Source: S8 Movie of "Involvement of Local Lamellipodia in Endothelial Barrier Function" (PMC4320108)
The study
The authors film living human umbilical vein endothelial cells (HUVEC) in confluent monolayers, and measure barrier function separately. They compare the cells before and after agents known to weaken the barrier (thrombin) or strengthen it (sphingosine-1-phosphate, S1P).

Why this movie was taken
It is part of a set on cell-cell junctions. HUVEC express VE-cadherin-GFP, a fluorescent version of an adhesion protein of endothelial junctions, shown in greyscale. Enough signal is spread through the cell to show its whole footprint. The monolayer is confluent, but not every cell expresses detectable GFP, so dark areas are not necessarily empty. S1P (2 µM) is added during the recording and not washed out; a printed label reads "S1P Added", but the text does not give the exact time of addition. Single panel, fluorescence time-lapse at 37°C, about 15 s per frame, printed clock 0 to 40 min. Scale bar 10 µm. The meaning of the white arrow in the first frame is not stated for this movie.

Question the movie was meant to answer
Do VE-cadherin-GFP at the junctions and the cell edges behave differently before and after S1P, and if so, how?

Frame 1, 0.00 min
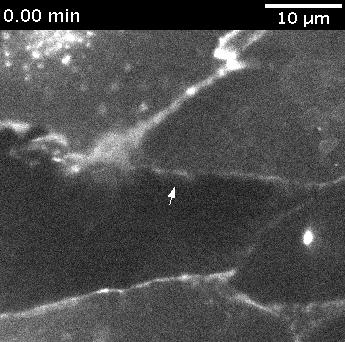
Several endothelial cells meet here in a confluent sheet, held together by VE-cadherin. Its extracellular domains bind VE-cadherin on the neighbouring cell, and catenins couple its tail to actin. In other endothelial work, this adhesion is continually remodelled by actomyosin tension, by endocytosis and by small lamellipodia that push over neighbours and form new contacts (PMC7815704). S1P is usually thought to strengthen cortical actin and promote spreading through S1P1, Gi and Rac1. In HUVEC, however, one study found the early barrier rise independent of Rac1, with RhoA activated near junctions (PMC4871357). The experiment asks whether S1P changes the junctions, the cell edges, or both.

The frame, presumably before S1P, shows intact but uneven contacts. VE-cadherin forms thin, nearly continuous lines along both long borders of a weakly expressing cell, whose dim body is probably still covered by cell. Those lines need GFP from only one partner, since untagged VE-cadherin can bind it. Near a meeting point of cells, the line broadens into a diffuse patch several micrometres wide, probably overlapping membranes or an obliquely tilted contact. Beside it the junction is ragged and looped, suggesting active remodelling. The arrow points to the upper border of the dim cell; the same kind of arrow is labelled "Local lamellipodia" in the study's baseline VE-cadherin movie, so it probably marks one here. The strongly expressing cell also holds many VE-cadherin puncta, probably secretory or endocytic vesicles. Brightness differences between borders partly reflect expression, so they cannot be read directly as adhesion strength.

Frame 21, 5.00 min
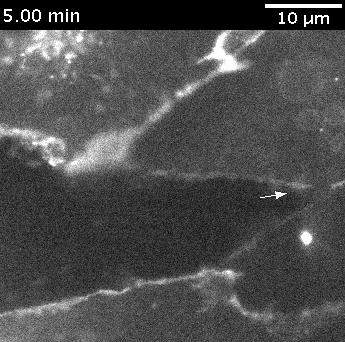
Without any S1P label yet, the cells already send out short-lived protrusions one or two at a time, while their junctions hold. This is the baseline. Beneath the dim cell's upper border a faint fringe of membrane reaches about 1.5 µm beyond the VE-cadherin line by 1.5–2 min and is soon gone. The arrow follows it for nearly 4 µm along the border. Other arrows mark a small outgrowth of the lower border (2.25–4.50 min) and activity at the dim cell's tapering end (from 3.75 min). These are probably local lamellipodia, although actin is not labelled. The dim cell's uncovered territory stays nearly constant, so such protrusions come and go without net advance.

Along the strongly expressing cell, the separated, ragged VE-cadherin pieces draw together into a more continuous line ending in a small loop. Next to it, the diffuse patch spreads into a more uniform, sharper-edged plaque. That favours a broad overlap of two cells' membranes, probably made by a lamellipodium sliding across its neighbour.

The upper border shows a break in its line near its far end, which could be thinned VE-cadherin rather than a gap between cells. At the lower meeting point, a straight contact bows by about 1–2 µm, consistent with a local push or altered tension. The puncta also reshuffle, as expected of trafficking vesicles.

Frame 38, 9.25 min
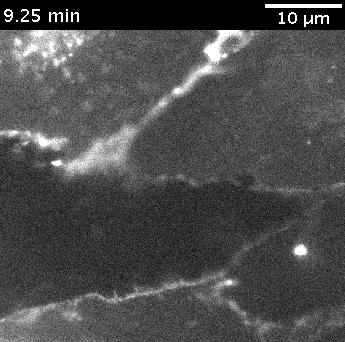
Before any S1P label, the cells keep trading small stretches of contact while the sheet stays joined. The continuity gained earlier along the strongly expressing cell was temporary: its VE-cadherin loop first rounds up, by about 6 min, then collapses by 8 min, leaving a compact cluster and a separate bright spot at the plaque's tip. An arrow follows that site from 5.50 to 7.00 min, so a brief protrusion may have opened the loop; VE-cadherin-GFP alone cannot tell. The plaque itself persists. From 7.50 to 8.75 min another arrow marks a faint tongue growing from its lower edge toward the dim cell, probably a weak lamellipodium, and the tongue is still there at 9.25 min.

The dim cell's upper border turns from smooth to scalloped, consistent with small opposing pushes and pulls along one junction. Its break mostly refills, favouring thinned VE-cadherin over a gap. The lower border shifts by about 1 µm and bears short spikes, perhaps filopodia or membrane strands under tension. At the brightest junction, VE-cadherin spurs retract as the cluster shifts by a little over 1 µm, part of which may be drift.

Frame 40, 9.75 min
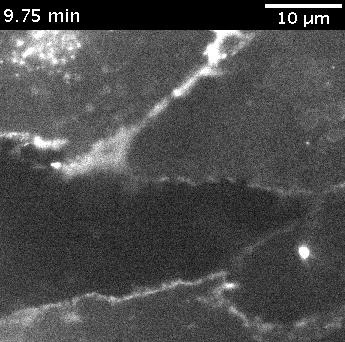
The endothelial sheet stays joined and close to its baseline state. With no S1P label printed yet, nothing here can be read as a response to the drug. The broad VE-cadherin plaque, the separate spot at its tip and the brightest cluster near the strongly expressing cell all keep their form and place over 30 s, so these contacts are more stable than the fine edge structures around them.

The clearest difference is along the dim cell's lower border, where the short spikes are no longer visible and the VE-cadherin line looks smoother. Fine protrusions or membrane strands could retract this quickly, but focus was briefly lost at 9.50 min and a slightly different focal plane could also hide them. The same caution applies to the fainter VE-cadherin beside the lower meeting point, which does not show that the cells have separated. That focus loss may come from handling during S1P addition, but this is a guess.

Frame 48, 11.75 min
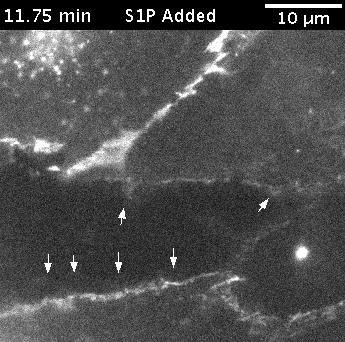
Within two minutes of the S1P label, which first prints at 10.00 min, the neighbours begin to protrude over the dim cell at many sites at once. Arrows appear from 10.50 min and mark seven sites by 11.50 min, against never more than two together before. Faint membrane now fringes the lower border ahead of its VE-cadherin line, and the dim cell's uncovered territory has already shrunk by more than it varied during the baseline, although each single protrusion is still no larger than a baseline one. The border itself moves too: the neighbour below straightens it, and a dip shifts up to about 1 µm toward the dim cell. A faint tongue persists beneath the plaque.

The speed and breadth fit an S1P-driven burst of lamellipodia; in the study's GFP-actin cells, edges also ruffle together within about 1–2 minutes of S1P. Rac1 is the usual candidate, but RhoA near junctions mattered more for the early barrier response in one HUVEC study (PMC4871357), and neither is reported here. VE-cadherin shows no obvious overall gain yet.

Focus sharpens from about 10.75 min, so the more jagged line along the strongly expressing cell and its crisper puncta are partly optical. At the lower meeting point, a short, bright contact lengthens and shifts by nearly 1 µm, so remodelling continues without visible separation.

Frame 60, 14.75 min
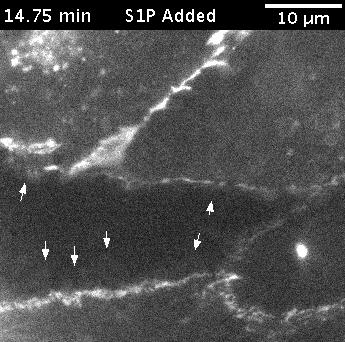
Nearly five minutes after the S1P label, the neighbour below is spreading over the dim cell in a broad, thin veil. The veil's front runs ahead of the VE-cadherin line, reaching about 5 µm beyond it in places. The arrows ride this front: one site advances about 3.4 µm between 11.00 and 13.25 min, roughly 1.5 µm per minute, which is a lamellipodial pace. Smaller protrusions push from the upper border, arrowed at two or three sites. The dim cell has lost about a quarter to a third of its uncovered territory, and because faint membrane is seen crossing it, neighbour spreading explains this better than contraction of the dim cell alone.

The junctions follow more slowly. The lower VE-cadherin line advances by about 0.5–1 µm and gains signal, most clearly at its far end. Since this continues while focus is steady, it probably reflects VE-cadherin gathering in the new overlap. Part of the upper border moves up to about 1 µm toward the dim cell, and its thin spots persist without visible separation.

The tongue beneath the plaque shortens from about 13.25 min and its base merges into the border line, as a transient protrusion would. Along the strongly expressing cell, a diffuse stretch beside the plaque condenses into a thin, bright line, probably a narrower overlap, although focus may contribute. The compact cluster reopens into a loop, so S1P has not stopped local remodelling.

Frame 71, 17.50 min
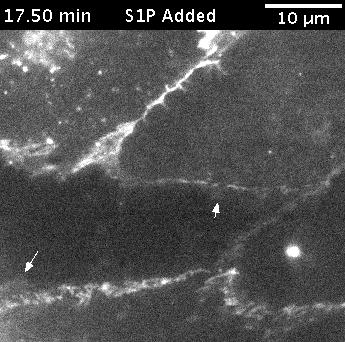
About 7.5 minutes after the S1P label, the neighbours are still spreading over the dim cell, and wide contacts are being reorganised at the same time. Near the dim cell's narrow end, a very faint veil from the lower border reaches about 5 µm beyond its VE-cadherin line by 16.00 min. Arrows at the upper border mark a second advance toward that end, and the cell at the tapering end moves its own faint border outward by roughly 1 µm. The dim cell's uncovered tip is therefore shrinking from three sides. At the newly arrowed far end of the lower border, another broad veil reaches into the dim cell's territory from about 16.75 min, probably a fresh lamellipodium.

VE-cadherin consolidates behind these fronts. The lower border advances by up to about 1 µm in parts, broadens into a lacy band, and now carries roughly one and a half to two times its baseline signal; upper contacts gain much less. The plaque beside the strongly expressing cell turns from a fairly even sheet into a mesh with bright margins. In other endothelial work, VE-cadherin forms plaques where lamellipodia overlap a neighbour and then clusters as they retract (PMC7815704), which would fit, although slightly sharper focus could add contrast here. The tongue below it is now gone. No contact visibly opens.

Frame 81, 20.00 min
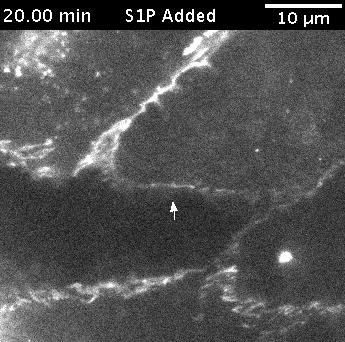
About ten minutes after the S1P label, the spreading neighbours have covered the dim cell's narrow end. At about 18 min the last dark wedge between the upper border and the tapering-end border fills with faint membrane, so the upper neighbour and the cell at the tapering end now probably overlap the dim cell there. The arrows had marked this advance along the upper border since 16 min. The tapering cell's faint border meanwhile becomes a clearer, bowed line, and the veil over the far end of the lower border sweeps along it behind its own arrow. Lamellipodia are the likely motor, but actin is not labelled.

The upper border also moves forward by about 0.5 µm, so junctions advance behind the membrane. The strongly expressing cell's junction shifts nearly 1 µm toward that cell, but the cell's vesicles and the isolated bright spot move at least as far, so drift may account for it.

VE-cadherin reorganises within the contacts. The brightest cluster gradually stretches into parallel strands, sliding about 2 µm along the junction, while nearby spurs persist. The lower band resolves into loops and forks, and short strands align beyond the meeting point, consistent with tension or clustering in overlaps. Focus was lost briefly at 18.00 min. No contact visibly opens.

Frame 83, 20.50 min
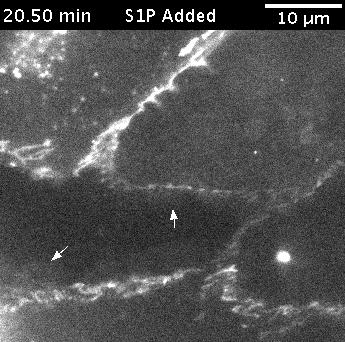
Neighbours now push veils of membrane into the dim cell's territory from above and below, while the VE-cadherin lines behind them stay almost in place. Below the upper border, a weak haze spreads about 2 µm beyond the line, and the arrow marking it moves about 1 µm in the same direction. At the far end of the lower border, the arrowed veil that has been travelling along it since about 17 min becomes slightly wider. Nearer the meeting point, a new veil rises above the lower border between 20.25 and 20.50 min without an arrow, its front moving nearly 2 µm or more within half a minute. These are best explained by lamellipodia sliding over or under the dim cell. They are faint, but their fronts advance coherently from frame to frame; similar, smaller fringes appeared before S1P.

The upper VE-cadherin line becomes more beaded as the veil advances, perhaps because adhesion clusters redistribute into the new overlap, although slight defocus could contribute. Beside the plaque, separate strands close into an elongated loop. The small shift of the bright junction is partly drift, since isolated spots move the same way. No gap opens.

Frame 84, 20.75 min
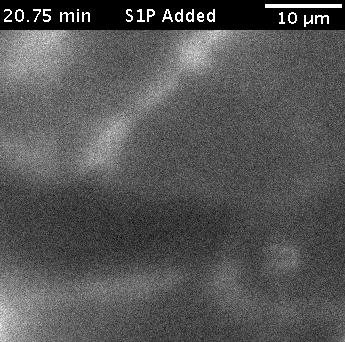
The endothelial sheet shows no readable biological change over these 15 s, because the whole field loses focus at once. VE-cadherin has not left the junctions: the lines, the plaque's mesh, the vesicle-like puncta and even the isolated bright spot all smear together, the spot into a broad disc. Real junction disassembly, through endocytosis or cleavage of VE-cadherin, would be unlikely to strike every structure this evenly and this fast.

The coarse arrangement survives. The strongly expressing cell's junction and the dim cell's lower border still lie where they were as wide bands, and the dim cell remains a dark strip between its neighbours, so no large retraction has occurred. Small gaps, and the fate of the two faint veils, cannot be judged until focus returns. As focus also failed at 18.00 min, my guess that the 9.50 min loss came from S1P handling is now weaker.

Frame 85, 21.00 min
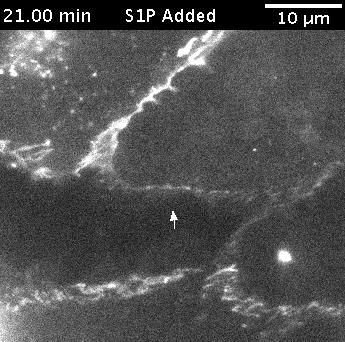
The sheet came through the focus loss with its junctions intact, which confirms that the blur at 20.75 min was optical. VE-cadherin could not plausibly leave and rebuild this detailed pattern within 15 s. The plaque still has its mesh and bright margins, the strongly expressing cell's junction keeps its spurs, and the lower border remains a lacy band of joined strands. No contact has visibly opened.

The veils survive too. The neighbour above the dim cell still extends its probable lamellipodium: a weak haze lies between the beaded VE-cadherin line and the remaining arrow. Below, no arrow remains, but the far-end veil is as wide as before, and the new veil nearer the meeting point has crept forward, its front now about 5 µm beyond the VE-cadherin line. VE-cadherin therefore stays concentrated behind the presumed leading edges, as expected if membrane advances before adhesions mature there. Beside the plaque, the two strands of the elongated loop have no clear join at their far end, so its closure at 20.50 min may have been brief or only apparent.

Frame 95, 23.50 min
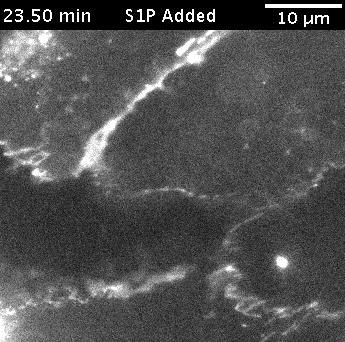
The plaque beside the strongly expressing cell is now closing up, as the overlap between the two cells probably narrows. Its margin facing the cell above the dim cell moves steadily, by about 1.5–2 µm, toward the opposite margin, and the VE-cadherin mesh condenses into a compact, brighter band. The strongly expressing cell's vesicles move about as far in the same direction, more than the isolated spot does, so that cell may be pulling back. The rest of that junction straightens and its spurs shorten, consistent with rising tension along it or retraction of the overlapping lamellipodium; actin is not labelled, so these cannot be separated.

The neighbours keep much of the dim cell covered. The lower veil still lies about 5 µm beyond its VE-cadherin line near the meeting point, with short upright strands appearing in it by 23 min, perhaps folds or filopodia. Edge activity shifts along the upper border toward the plaque: arrows move there from 21.50 min and are gone by 23.50 min, leaving the VE-cadherin line gently arched, with its plaque end faded into a broad haze. That suggests a shallow membrane overlap whose adhesions have spread out. At the dim cell's tapering end, the border curves more sharply toward the dim cell.

The lower border's lacy strands merge into a broad band, but softer focus there could explain this. No contact visibly opens, so S1P has not frozen junction remodelling.

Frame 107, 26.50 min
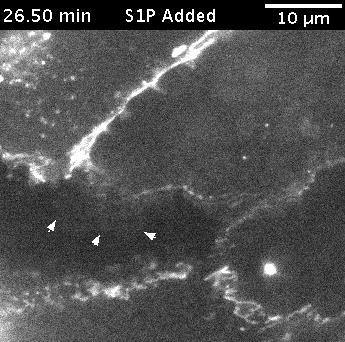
About 16 minutes after the S1P label, a broad lamellipodium is probably advancing from above across the dim cell while the lower veil begins to withdraw. A faint haze spreads from the stretch between the plaque tip and the arched upper border. Two arrows mark its front at 25.00 min and three from 25.25 min, spanning about 12 µm and lying up to 5–6 µm beyond the nearest VE-cadherin. In the stretch below the plaque, the front sweeps across several micrometres in less than two minutes. The arrow nearest the strongly expressing cell moves about 2 µm deeper in the last minute, while the farthest barely moves. The VE-cadherin line keeps its arch, so the membrane again appears to outrun its mature adhesions, and the veil emerges where VE-cadherin had already become diffuse. Little of the dim cell is now uncovered, roughly a third to a half of its area at the S1P label.

The lower veil's front falls back by about 1 µm near the meeting point, leaving curled strands just above the VE-cadherin band.

The plaque junction shifts about 1 µm toward the strongly expressing cell, partly through drift. Sharper focus at 26.50 min shows its mesh and spurs, and the lower border's lacy strands, so I overstated their loss at 23.50 min. Near the lower meeting point, strands open into a wider loop without visible separation.

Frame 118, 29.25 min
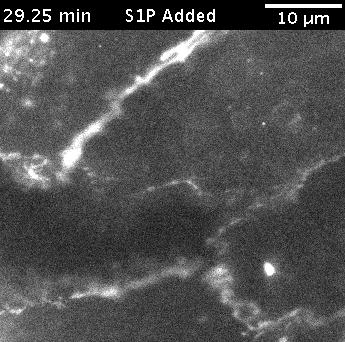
The strongly expressing cell's junction is compacting again, about 19 minutes after the S1P label. Its plaque shrinks from a mesh into a dense knob, mostly by 27.50 min, and shifts about 1 µm toward that cell. This supports the narrowing overlap suggested at 23.50 min, probably through tension or withdrawal of one membrane, although softer focus also blurs the mesh. Farther along, the detached VE-cadherin cluster meets the junction, leaving a narrow loop that persists, while a short middle stretch becomes wider and more diffuse. One junction can therefore tighten and loosen at once.

The broad upper veil holds its ground. Four arrows mark its front at 27.25 min, then vanish, but the front stays about where it was through 29.25 min, so the protrusion has stalled rather than retracted. The lower veil keeps shrinking to a narrow, diffuse fringe. The cell at the dim cell's tapering end advances roughly another 1 µm; the isolated bright spot barely moves, so this is not simply drift. The arch of the upper border instead rises somewhat under 1 µm away from the dim cell, so junctions can recede while the veil stays out. No contact visibly opens.

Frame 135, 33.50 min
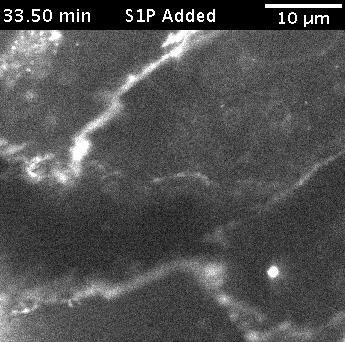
The sheet is now joining some contacts while another splits, about 23 minutes after the S1P label. At the dim cell's lower border, VE-cadherin links up with the patch at the lower meeting point: the weak stretch of about 2 µm between them fills by 31.50 min and stays filled. Clustering of VE-cadherin in a new overlap fits, although softer focus there also broadens the line. The junction between the cell above the dim cell and the cell at its tapering end straightens, consistent with tension or smoother cortical actin.

Edge activity is waning. The strongly expressing cell pushes a short, fairly bright tongue about 2 µm past its border with the dim cell, arrowed from 30.25 to 32.00 min; it then draws back, as a brief lamellipodium would. The broad upper veil begins to fade and retreat, and the dim cell's uncovered territory starts to grow again.

Along the strongly expressing cell, the dense knob shifts about 1.5 µm, more than drift explains, and grows a tail toward the neighbouring loop. Higher up, the detached cluster peels off again, so its meeting with the junction at 29.25 min was brief. No contact visibly opens.

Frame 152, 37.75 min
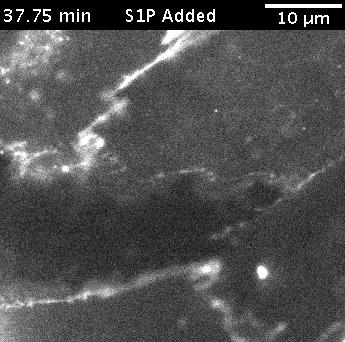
About 28 minutes after the S1P label, the neighbours are withdrawing from the dim cell. The broad upper veil pulls back by about 3 µm, and the dim cell's uncovered territory grows clearly. From about 35.50 min, a dark pocket up to 4 µm wide also clears between the upper border and the tapering-end junction, under a new faint VE-cadherin arch. The dim cell lay exposed there until about 18 min, and the pocket is now as dim as its body. The upper neighbour's thin edge has therefore probably withdrawn and uncovered it again, but a small gap cannot be excluded.

The junctions change with it. The dim cell's lower border turns gradually from a bent, frayed line into a nearly straight VE-cadherin line, with its middle stretch back near its signal before S1P. Near the lower meeting point its bulge toward the dim cell recedes by about 1 µm, partly undoing the earlier advance. Rising actomyosin tension along the contact would do this, as would loss of the overlap. The patch at its end resolves into a loop.

Along the strongly expressing cell, the middle of the junction develops a clear sideways step, and by about 37 min the dense knob has opened into a ring while a bright cluster separates from its tail. Overlap reopening is probable, so the earlier compaction was reversible; sharper focus may help reveal the ring.

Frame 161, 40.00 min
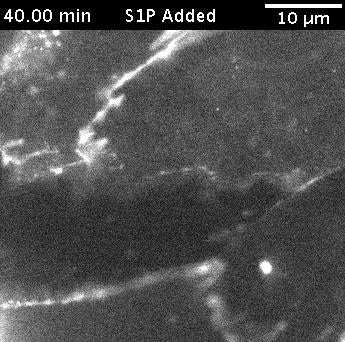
The sheet ends the recording joined, about 30 minutes after the S1P label, but still rearranging its contacts. Along the strongly expressing cell, the VE-cadherin ring breaks on one side by 38.50 min and spreads into a fan-shaped mesh with bright arms by 39.00 min, so the overlap there is probably still widening. The detached bright cluster moves about 1 µm farther away, drawing out a thin, straight strand, as expected if tension pulls on a contact that holds.

The junction between the upper neighbour and the tapering-end cell shifts about 1 µm toward the latter, while the isolated spot barely moves that way. The dark pocket now runs almost continuously into the dim cell's territory and is equally dim, which favours exposed dim cell over a gap without proving it.

Across this field, S1P was followed within a minute or two by many edge protrusions at once, probably lamellipodia. The neighbours spread over the dim cell for about 16 minutes and then partly withdrew, leaving about 60% of its earlier territory uncovered at the end. VE-cadherin rose along the lower border during the spreading and fell back along its middle stretch, but there was no uniform gain across the sheet and no halt in remodelling. One field without a vehicle control cannot establish cause.

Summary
Endothelial cells stay joined through VE-cadherin while tension, trafficking and lamellipodia remodel their contacts. Before S1P (0–9.75 min), short-lived protrusions appear one or two at a time, and the dim cell's uncovered territory stays nearly constant. The S1P label prints at 10.00 min. By 11.50 min, arrows mark seven sites, and faint veils, probably lamellipodia, then spread over the dim cell from both sides, reaching about 5 µm beyond the VE-cadherin lines (14.75, 21.00 and 26.50 min). The dim cell's narrow end is covered by about 18 min. At 26.50 min only about a third to a half of its earlier territory is uncovered. The lower border becomes a lacy band (17.50–26.50 min). The veils then stall and withdraw; the last arrow runs 30.25–32.00 min, and by 40.00 min about 60% is uncovered again. The plaque becomes a mesh by 17.50 min, a knob by 27.50 min, a ring by about 37 min and a fan by 39.00 min. No contact visibly opens; the late dark pocket is probably re-exposed dim cell.

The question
Largely answered for this field. Edges behave differently: never more than two arrows at once before S1P, up to seven after it, and small fringes give way to broad veils that shrink the dim cell's exposed area and later retreat. Arrows are the authors' scoring, but the veil fronts and exposed area show the same change without them. VE-cadherin changes less uniformly. The lower border carries about one and a half to two times its baseline signal at 16–24 min, and its middle stretch returns near baseline by 37 min; the upper border gains little. The two long VE-cadherin lines approach from about 14.3 to 11.5 µm, then part to 13.5 µm. Other contacts compact, loosen or split, as some did before S1P. Drift, changing focus (sharper from 10.75 min), a short baseline, one field and no vehicle control prevent firm attribution to S1P. An untreated companion movie shows local lamellipodia without S1P, while a GFP-actin movie shows a similar burst after it.

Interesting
1. Membrane runs ahead of VE-cadherin: veils extend about 5 µm beyond the lines, and the lower junction advances more slowly behind. Adhesions may mature only after overlap forms. Fairly sure of the order, since faint fronts advance coherently over many frames; unsure of the cause. Test with membrane and actin markers, and different VE-cadherin tags in neighbouring cells.

2. The response is transient: spreading for about 16 minutes, then withdrawal, with VE-cadherin at the lower border rising and partly falling. S1P might first promote overlap, then tension might narrow it. Moderately sure of the cycle, low confidence in the mechanism; Rac1 is often proposed, but in HUVEC the early barrier rise did not need it and RhoA was active near junctions (PMC4871357). Test with vehicle controls, Rac1, RhoA and Arp2/3 inhibition, and laser cutting to measure tension.

3. The plaque condenses, then reopens, while stretches of the same junction change differently and a thin strand is drawn out by 40.00 min. Tension and adhesion may be set over a few micrometres. Fairly sure of the shape changes, unsure of the cause. Test with a myosin reporter, a VE-cadherin tension sensor and photobleaching, separating clustering from turnover.

